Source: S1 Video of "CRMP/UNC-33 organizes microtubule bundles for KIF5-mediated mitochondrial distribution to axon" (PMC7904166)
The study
The authors use the PVD sensory neuron of living C. elegans, which has one axon and two main dendrites, to ask how motor proteins, their regulators and microtubule organisation affect where mitochondria are placed in the cell.

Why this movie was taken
It images mitochondria and one class of microtubules together. The worm carries the transgene ntuIs10, with no mutant background stated. Green is TOMM-20::GFP, marking mitochondria. Red is UNC-116-rigor::mCherry, a kinesin-1 (KIF5) motor domain mutated so that it binds microtubules without letting go; the authors use it to mark stable, acetylated microtubules. Both are expressed from the PVD promoter Pdes-2. Worms were immobilised with levamisole and imaged by Airyscan confocal microscopy. It is a single merged panel. The methods give 30-40 s per frame for 10 min; the printed clock runs from 0 to 09:05 (min:s), about 34 s per frame. Scale bar 5 µm. The round orange spots are not identified in the paper.

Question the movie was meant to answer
Do mitochondria in the PVD neuron change position over these minutes, and how do their positions relate to the red-labelled microtubules?

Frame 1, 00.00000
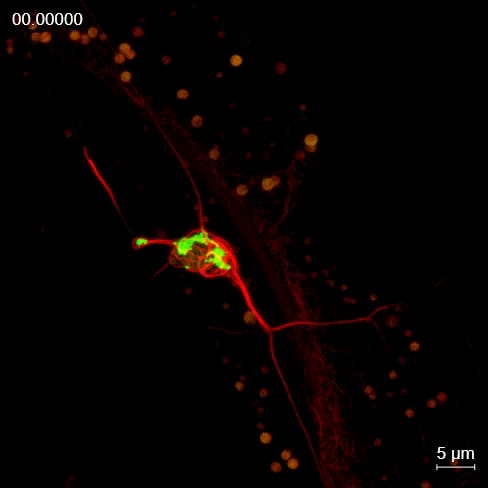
The PVD neuron supplies its long axon and dendrites with mitochondria made largely around the cell body. In neurons generally, kinesin-1, coupled through adaptors such as Miro and TRAK, carries them toward microtubule plus ends and dynein carries them toward minus ends, while anchoring holds many in place. Other work finds minus-end-out microtubules in PVD's anterior dendrite and plus-end-out ones in its axon and posterior dendrite (PMC9714909), so the same motor can export cargo into one process and retrieve it from another. The movie tests whether mitochondria move along, or stay beside, the stable microtubules marked by rigor kinesin-1. That marker could itself obstruct traffic.

At the start, TOMM-20 places nearly all visible mitochondria in clumps within the soma, around a darker region that is probably the nucleus, with one small isolated mitochondrion at the soma's far edge. Another fills a swelling about 4 µm from the soma, where a microtubule-marked stalk turns and continues as a very faint strand toward a strongly marked segment; this is probably one neurite with a bend or varicosity. Rigor kinesin outlines curved bundles around the soma periphery and continues into a thick neurite that branches, and into a thinner one on the opposite side. Beyond a faint TOMM-20 tip at the thin neurite's base, neither holds a visible mitochondrion, so having stable microtubules does not guarantee occupancy. I cannot securely assign axon and dendrites. The round spots, signalling in both channels, are probably autofluorescent granules outside PVD. Motion cannot be judged yet.

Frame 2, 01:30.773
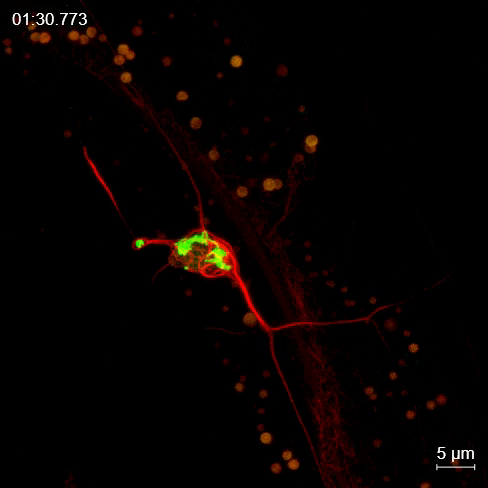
The neuron is holding its mitochondria in place. In the soma, the TOMM-20-marked clumps keep nearly the same outline beside the same curved microtubule bundles, and no mitochondrion has appeared in the branched neurite or the thinner one. Mitochondria carried by motors typically travel at tenths of a micrometre per second or faster, so sustained transport over 90 s would carry one many micrometres. These are probably anchored, entangled with each other, or without engaged motors, although a brief excursion between frames could be missed.

The one clear change is in the swelling. The mitochondrion there was elongated toward the soma, about 1.4 µm long, and has drawn in that end to become a more compact, rounded body about 1.0 µm long. It stays within the swelling and does not travel along the microtubules in the stalk. It may have contracted, or turned end-on within the swelling; two views cannot separate these. The rigor-kinesin tracks keep their layout, so lost tracks do not explain the lack of traffic.

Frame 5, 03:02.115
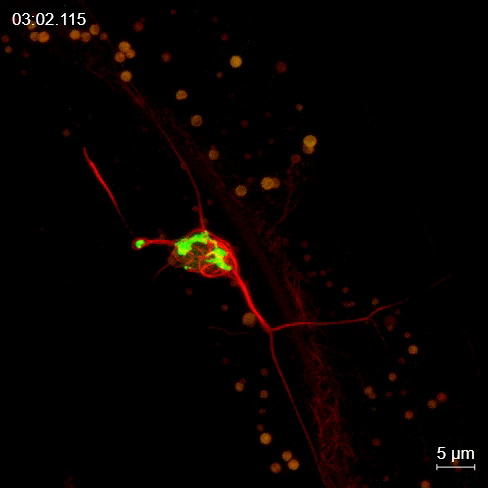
The PVD neuron continues to hold its mitochondria in place. Over another 90 s the TOMM-20 clumps in the soma keep their outlines beside the same rigor-kinesin bundles, and no mitochondrion enters a neurite. Three minutes without net movement makes a brief pause between runs less likely and favours anchoring, entanglement or disengaged motors. Immobilisation or the rigor motor itself could contribute.

The mitochondrion in the swelling changes outline slightly, perhaps by tilting or flexing, but stays put. This modest change does not continue the earlier rounding, so it gives no support to progressive contraction. The small isolated mitochondrion at the soma's far edge extends a faint tail of about 0.4 µm, so even a mitochondrion that goes nowhere can remodel locally, unless more of it has simply come into focus.

The faint strand leaving the swelling toward the strongly labelled segment persists. The mitochondrion therefore sits where marked microtubules thin out, which could make onward transport harder, although a neurite dipping out of focus would look the same.

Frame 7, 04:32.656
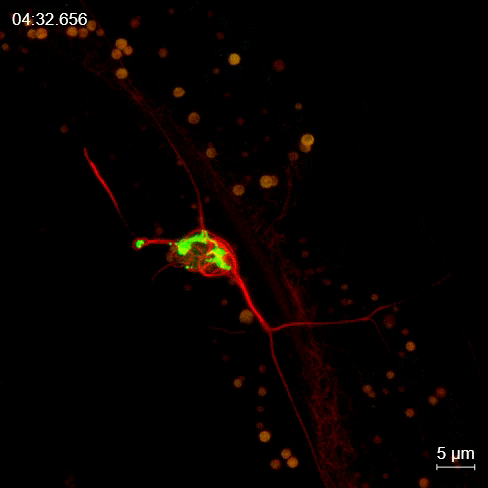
The soma's mitochondria remain in their clumps, but a small TOMM-20 speck now sits at the mouth of the stalk leading to the swelling. At 03:02 the edge of the TOMM-20 mass stopped at this corner of the soma; now a separate speck lies about 0.6 µm beyond it, where rigor-kinesin-marked microtubules enter the stalk. A motor may have drawn a thin tip out of the clump, and fission may have freed it. A thin bridge too dim to see, or a mitochondrion rising into focus, would look the same, and one frame cannot show whether it will continue along the stalk, so this is not yet evidence of export.

The isolated mitochondrion at the soma's far edge now looks like two beads where it had a tail before, perhaps constricting in the middle, though they are not clearly separate. The other mitochondria hold their places, including the one in the swelling, so the changes are small exceptions to the general anchoring. The round granules slide about 0.4 µm relative to the nearly fixed soma, which supports their lying in other tissue and shows that the immobilised worm still shifts slightly, perhaps enough to change focus.

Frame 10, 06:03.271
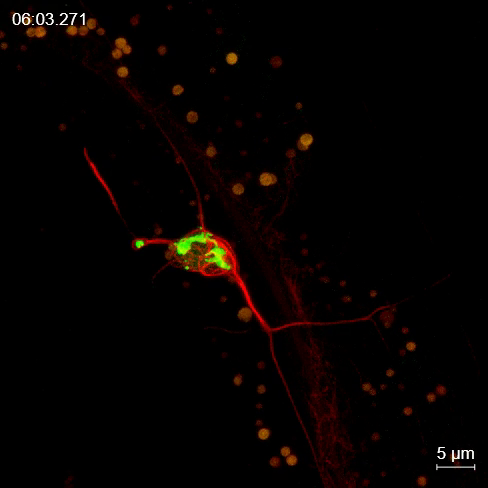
The soma's mitochondria are reshaping at the cell's edge without any being seen to leave. The TOMM-20 speck at the mouth of the stalk is no longer separate. The stalk is empty and the mitochondrion in the swelling is no larger, so the speck most likely rejoined the clump or left focus.

A similar speck now sits where the thin neurite leaves the soma, about 0.3 µm beyond where the clump ended at 04:32 and slightly to the side of the marked bundle. The clump itself has drawn back there by about 0.25 µm, leaving a gap of roughly half a micrometre, and sends a short finger of TOMM-20 sideways from the neurite's base, just inside the soma's peripheral rigor-kinesin bundle. At the soma's far edge, the two beads are one again and a fainter speck has appeared beside it. Motors may be pulling tips of a tethered network along these tracks until anchoring or elasticity draws them back. Slight tilting of the worm could also bring different tips into view, and the granules outside PVD are still drifting.

The main clumps and the mitochondrion in the swelling hold their places. After six minutes, mitochondria remodel at the soma's edge, but none has been seen to travel along a neurite.

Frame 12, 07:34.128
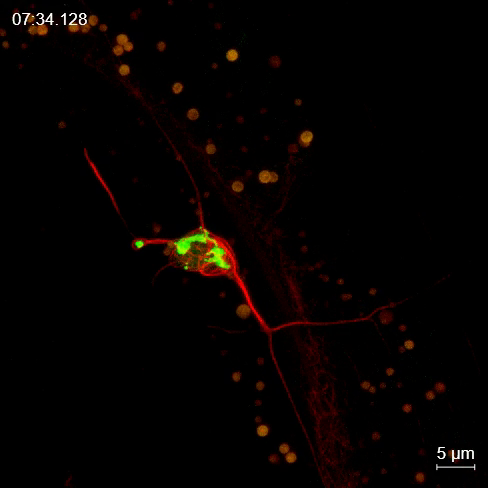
The PVD neuron is still retaining its mitochondria, and the separate speck has not advanced. The TOMM-20 speck at the base of the thin upper neurite stays within about 0.1 µm of where it was 90 s ago, neither moving out along the rigor-kinesin-marked microtubules nor returning to the clump. A steady outward pull is therefore not supported here; this piece looks held at the neurite entrance.

Below it, the clump's edge again reaches the same entrance, now as a tapered TOMM-20 strand, having drawn back at 06:03. It extends only about as far as it did in the first minutes, so this looks like local back-and-forth rather than a new advance. The finger that ran sideways along the peripheral bundle is gone. These could be tubules drawn out and released, or ones passing through focus, since the granules outside PVD have again drifted about 0.4 µm past the nearly fixed soma.

The mitochondrion in the swelling changes outline slightly but stays put, and the branched neurite remains without visible mitochondria. Over seven and a half minutes, stable tracks have been available, but the images, 90 s apart, show only submicrometre rearrangements, so something other than missing tracks probably limits export.

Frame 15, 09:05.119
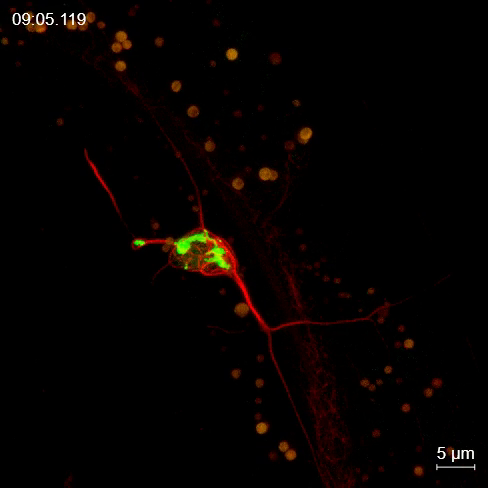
The PVD neuron ends the recording with its mitochondria still retained, changing shape within their compartments rather than travelling. The TOMM-20 mitochondrion in the swelling lengthens from about 1.0 to 1.3 µm along the axis of the rigor-kinesin-marked stalk, recalling its elongated start. Both ends move outward, the one away from the soma slightly more, so this is stretching or turning in place and not a step toward the soma. The reversal argues against lasting contraction; brief motor pulls could contribute.

At the thin upper neurite, the separate speck is gone, while the strand from the soma's clump still reaches the entrance and no mitochondrion lies beyond it. The speck may have fused with the strand, withdrawn or left focus, since granules outside PVD have again drifted by about 0.4 µm. A different TOMM-20 speck now lies within the peripheral microtubule bundle between the two clumps and the soma's edge, on the side that leads to the branched neurite. It is far from where the lost speck was, and one image cannot link them. It remains inside the soma.

Over nine minutes, mitochondria stay beside some stable microtubules while other marked neurites remain empty. Tracks alone therefore do not explain their placement; anchoring or limited motor engagement probably contributes, although rigor kinesin could also suppress movement.

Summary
The PVD neuron holds its mitochondria in a few places while stable microtubules run through the soma and into several neurites. Tracks alone do not move cargo: in neurons generally, adaptors couple mitochondria to kinesin-1 or dynein, and anchors oppose movement. From 0:00 to 09:05, the large TOMM-20 clumps stay in the soma beside curved rigor-kinesin bundles. One mitochondrion stays in a bend or varicosity about 4 µm away. It is elongated at 0:00 (about 1.4 µm), rounder from 01:30 (about 1.0 µm) and elongated again at 09:05 (about 1.3 µm), extending at both ends, so it reshapes or rotates in place.

At the soma's edge, a speck appears at the stalk's mouth at 04:32 and is no longer separate at 06:03. Another appears at the upper neurite's base at 06:03, persists at 07:34 and is gone at 09:05, when a third lies within the peripheral microtubule bundle. A small isolated mitochondrion at the soma's far edge also changes shape. These could be tethered tips, brief fission and fusion, or focus changes. Retention probably reflects anchoring or limited motor engagement, but rigor kinesin could contribute.

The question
The movie answers partly. It contains seven distinct images, about 91 s apart, and none shows sustained movement along a neurite: 0:00, 03:02 and 09:05 have nearly the same soma clumps and the same occupied swelling. The small changes at the soma's edge (04:32 to 09:05) are mostly submicrometre and could involve focus. Brief excursions between frames cannot be excluded. In the study's wild-type movie, which shows TOMM-20 alone, most mitochondria also stay put, but one leaves the soma's clump and travels about 18 µm in 129 s, roughly 0.14 µm/s, before reversing. If the same immobilisation was used, it does not by itself stop transport, and a run like that would probably have been caught here.

Mitochondria lie close to rigor-kinesin-marked microtubules in the soma and swelling, yet the strongly marked branched neurite and the upper neurite beyond its base stay visibly empty throughout. Stable microtubules are therefore insufficient for occupancy. Whether they are needed, anchor mitochondria or obstruct them remains untested in this one neuron. The marker is a real concern: in cultured cells, high levels of a rigor kinesin-1 marker cluster mitochondria around the nucleus, while low levels leave transport nearly normal (PMC9998657). The expression level here is unknown.

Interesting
1. The occupied swelling lies where rigor-kinesin labelling thins to a very faint strand before a strong segment resumes. This persists throughout. Mitochondria might stall where stable tracks thin out. The dim stretch is clear, but its cause is uncertain: the neurite may simply leave focus. Z-stacks with tubulin and membrane markers, then laser cutting of microtubules, would test this.

2. Rigor-kinesin bundles loop around the soma, and the mitochondrial clumps keep their places among them for nine minutes. The bundles might cage or tether mitochondria. The arrangement is clear, but a causal role is speculative: wild-type mitochondria also clump in the soma, and high levels of rigor kinesin can themselves bundle microtubules (PMC9998657). Comparing neurons without it, or depolymerising microtubules, would test this.

3. Granules outside PVD shift in broadly the same direction by roughly 0.7–2 µm over the movie while the soma barely moves. Neighbouring tissue may slide past a neuron fixed to the body wall. Similar granules appear in the study's TOMM-20-only wild-type movie, and gut granules autofluoresce across much of the visible spectrum (PMC12317342), so intestine is likely. I am confident of the relative shift, but not of the tissue. Gut and epidermal markers, with full volumes, would identify it and show whether the sliding tilts the neuron.

